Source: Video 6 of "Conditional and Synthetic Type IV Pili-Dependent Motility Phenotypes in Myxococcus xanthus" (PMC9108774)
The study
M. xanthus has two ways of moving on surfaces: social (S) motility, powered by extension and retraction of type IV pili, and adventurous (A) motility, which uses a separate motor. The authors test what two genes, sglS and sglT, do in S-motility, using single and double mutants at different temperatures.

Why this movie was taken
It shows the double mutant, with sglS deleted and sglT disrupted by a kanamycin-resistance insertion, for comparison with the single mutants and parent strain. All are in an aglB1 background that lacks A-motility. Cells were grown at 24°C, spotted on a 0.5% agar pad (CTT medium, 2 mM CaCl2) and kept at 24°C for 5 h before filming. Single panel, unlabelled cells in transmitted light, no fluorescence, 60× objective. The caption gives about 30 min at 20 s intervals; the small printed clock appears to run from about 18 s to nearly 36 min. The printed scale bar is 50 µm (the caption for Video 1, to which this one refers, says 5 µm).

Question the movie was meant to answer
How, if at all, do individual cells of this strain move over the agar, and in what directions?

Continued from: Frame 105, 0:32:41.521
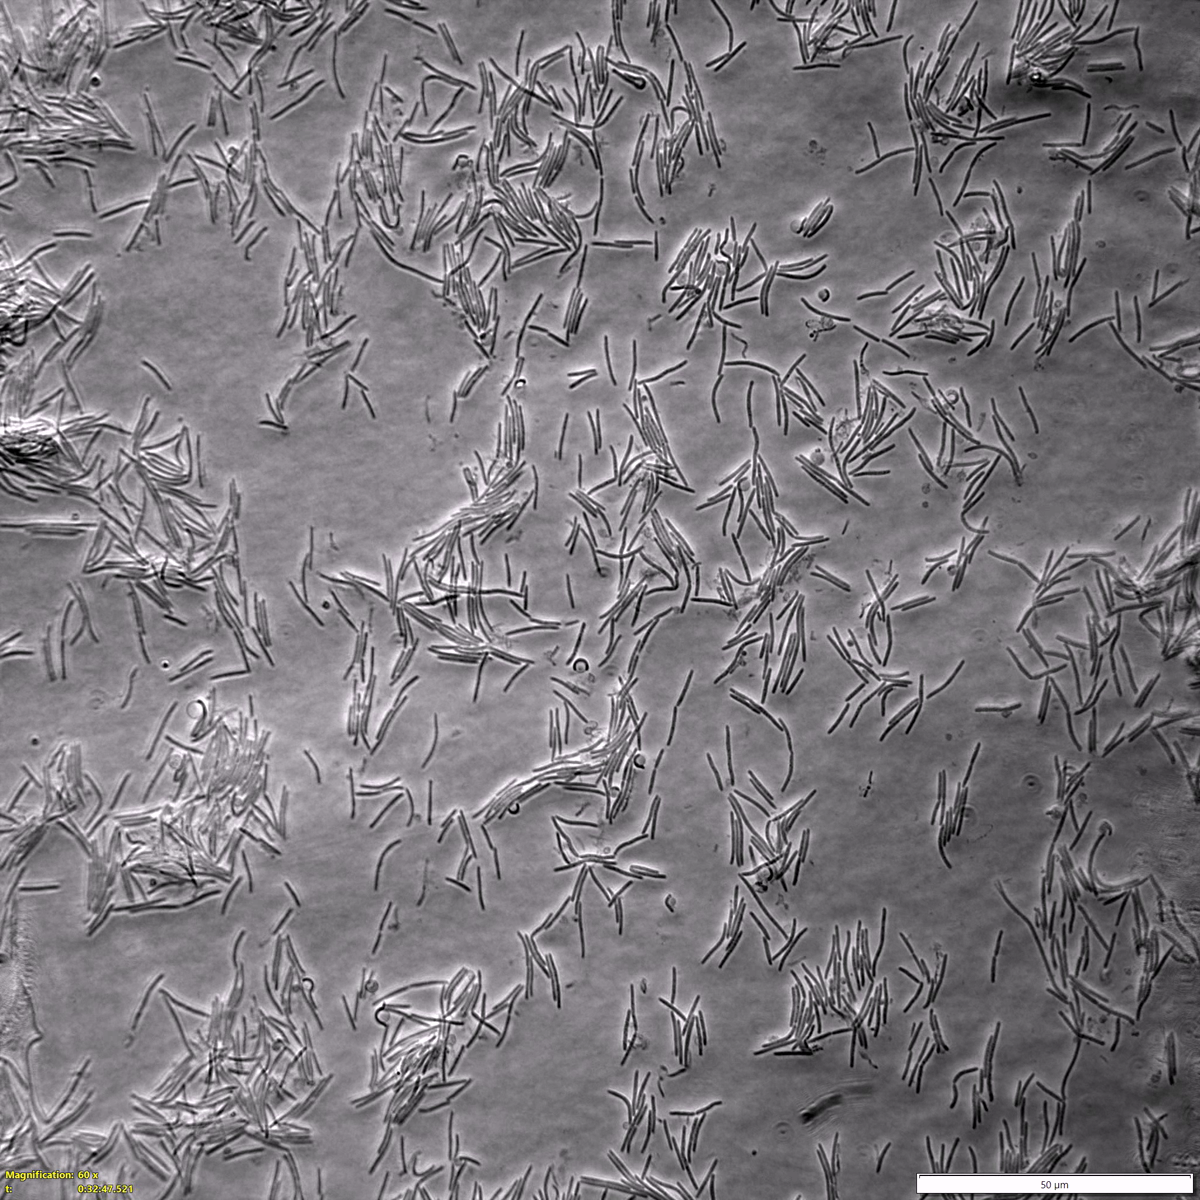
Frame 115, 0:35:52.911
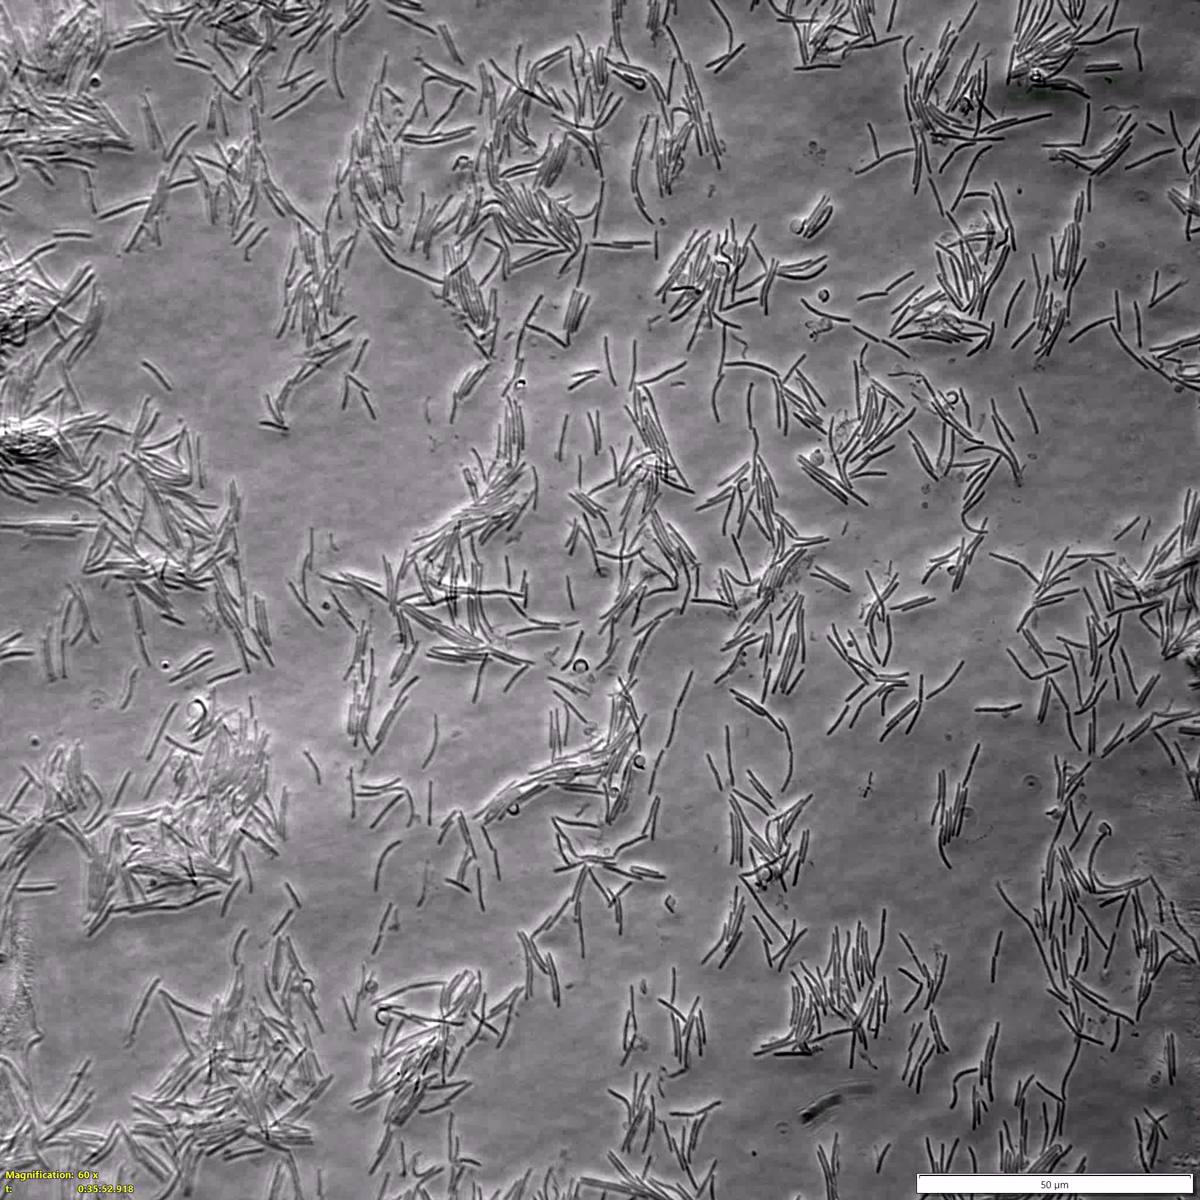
The double-mutant cells end the movie without a sustained run, though a few still slide. Over the last three minutes a rod on the outer edge of the group above centre moves about 5 µm outward again, and the rod above the topmost central group settles back into contact. Most lone rods, pole-to-pole contacts and group-edge cells keep their places.

One more cell fails abruptly. In a group right of centre, a nearly straight rod thins and a dark blob appears at its end within one 20-second interval near 33:30, after keeping its outline throughout; lysis is the simplest reading.

Over nearly 36 minutes, then, almost all cells lacking functional sglS and sglT stay put at 24°C. A small minority move along their long axis, in either direction and beside other cells, by up to about a body length before reversing. That favours severely reduced, non-persistent pilus traction over its complete absence. Comparison with the parent and single mutants would show whether the genes compensate for each other; pilus and exopolysaccharide assays would be needed to find the failing step.

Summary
In S-motility, *M. xanthus* extends type IV pili from its leading pole. They attach to exopolysaccharide or the surface and retract, pulling the cell forward. With A-motility blocked by aglB1, travel along the long axis would be expected to come from these pili. Nearly all double-mutant cells stayed put from 0:18 to 35:52, and no group spread over bare agar.

A small minority of the hundreds of cells did move. A rod in an open chain right of centre slid about 6 µm along its neighbour and back, more than once. A rod above the topmost central group went out by up to 6 µm and returned repeatedly. A long rod at a lower-left group's edge moved about 4 µm each way, and rods on the edge of a group above centre slid inward and out again. Speeds were about 1-5 µm per minute. Weak or infrequent pilus traction is the likeliest cause, but pili, polymer and adhesion were not measured. Separately, a few cells bulged, curled or collapsed.

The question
Most individual cells did not move. The few that did moved along their long axis, in both directions, beside or just off other cells, and turned back after about a body length, so net travel was negligible. The shift of a little over 1 µm at 6:27–6:42, the chain cell's return between 14:52 and 18:39, and the outward trip between 23:38 and 28:10 show this best.

The movie answers the descriptive question, though submicrometre moves could be missed. It has no internal control, but the study's companion movies at 24°C help: in the parent, the *sglS* deletion and the *sglT* insertion strain, most cells changed place within about four minutes, with *sglT* cells moving more in groups and less between consecutive frames. The near-complete block is therefore specific to losing both functions, unless this pad differed. Which step fails remains unknown.

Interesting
1. Some cells lose integrity. The short curved rod between the right-hand groups bulges on both sides from about 4:10 to 4:50 and shrinks to a ragged remnant; a bent rod collapses near 21:00-22:40, its neighbour swells, and another rod thins abruptly near 33:30. Lysis is likely, its cause unknown. Propidium iodide and unexposed pads, with parent controls, would test light damage.

2. At least two rods curl around rounded bodies, one into a horseshoe below the central group between about 7:20 and 18:39, another into a hook at a lower-left group's edge. One-sided wall failure is my guess, with moderate confidence. A membrane dye and focal stacks would test it.

3. The shuttling cells may retain a few working pili. In other work, pilT mutants are immotile as single cells while pilU mutants make rare moves with negligible net displacement (PMC13584747). I am confident of the movement and less so of its cause. Labelled pili, plus *pilA* and *pilT* deletions in this background, would test it.

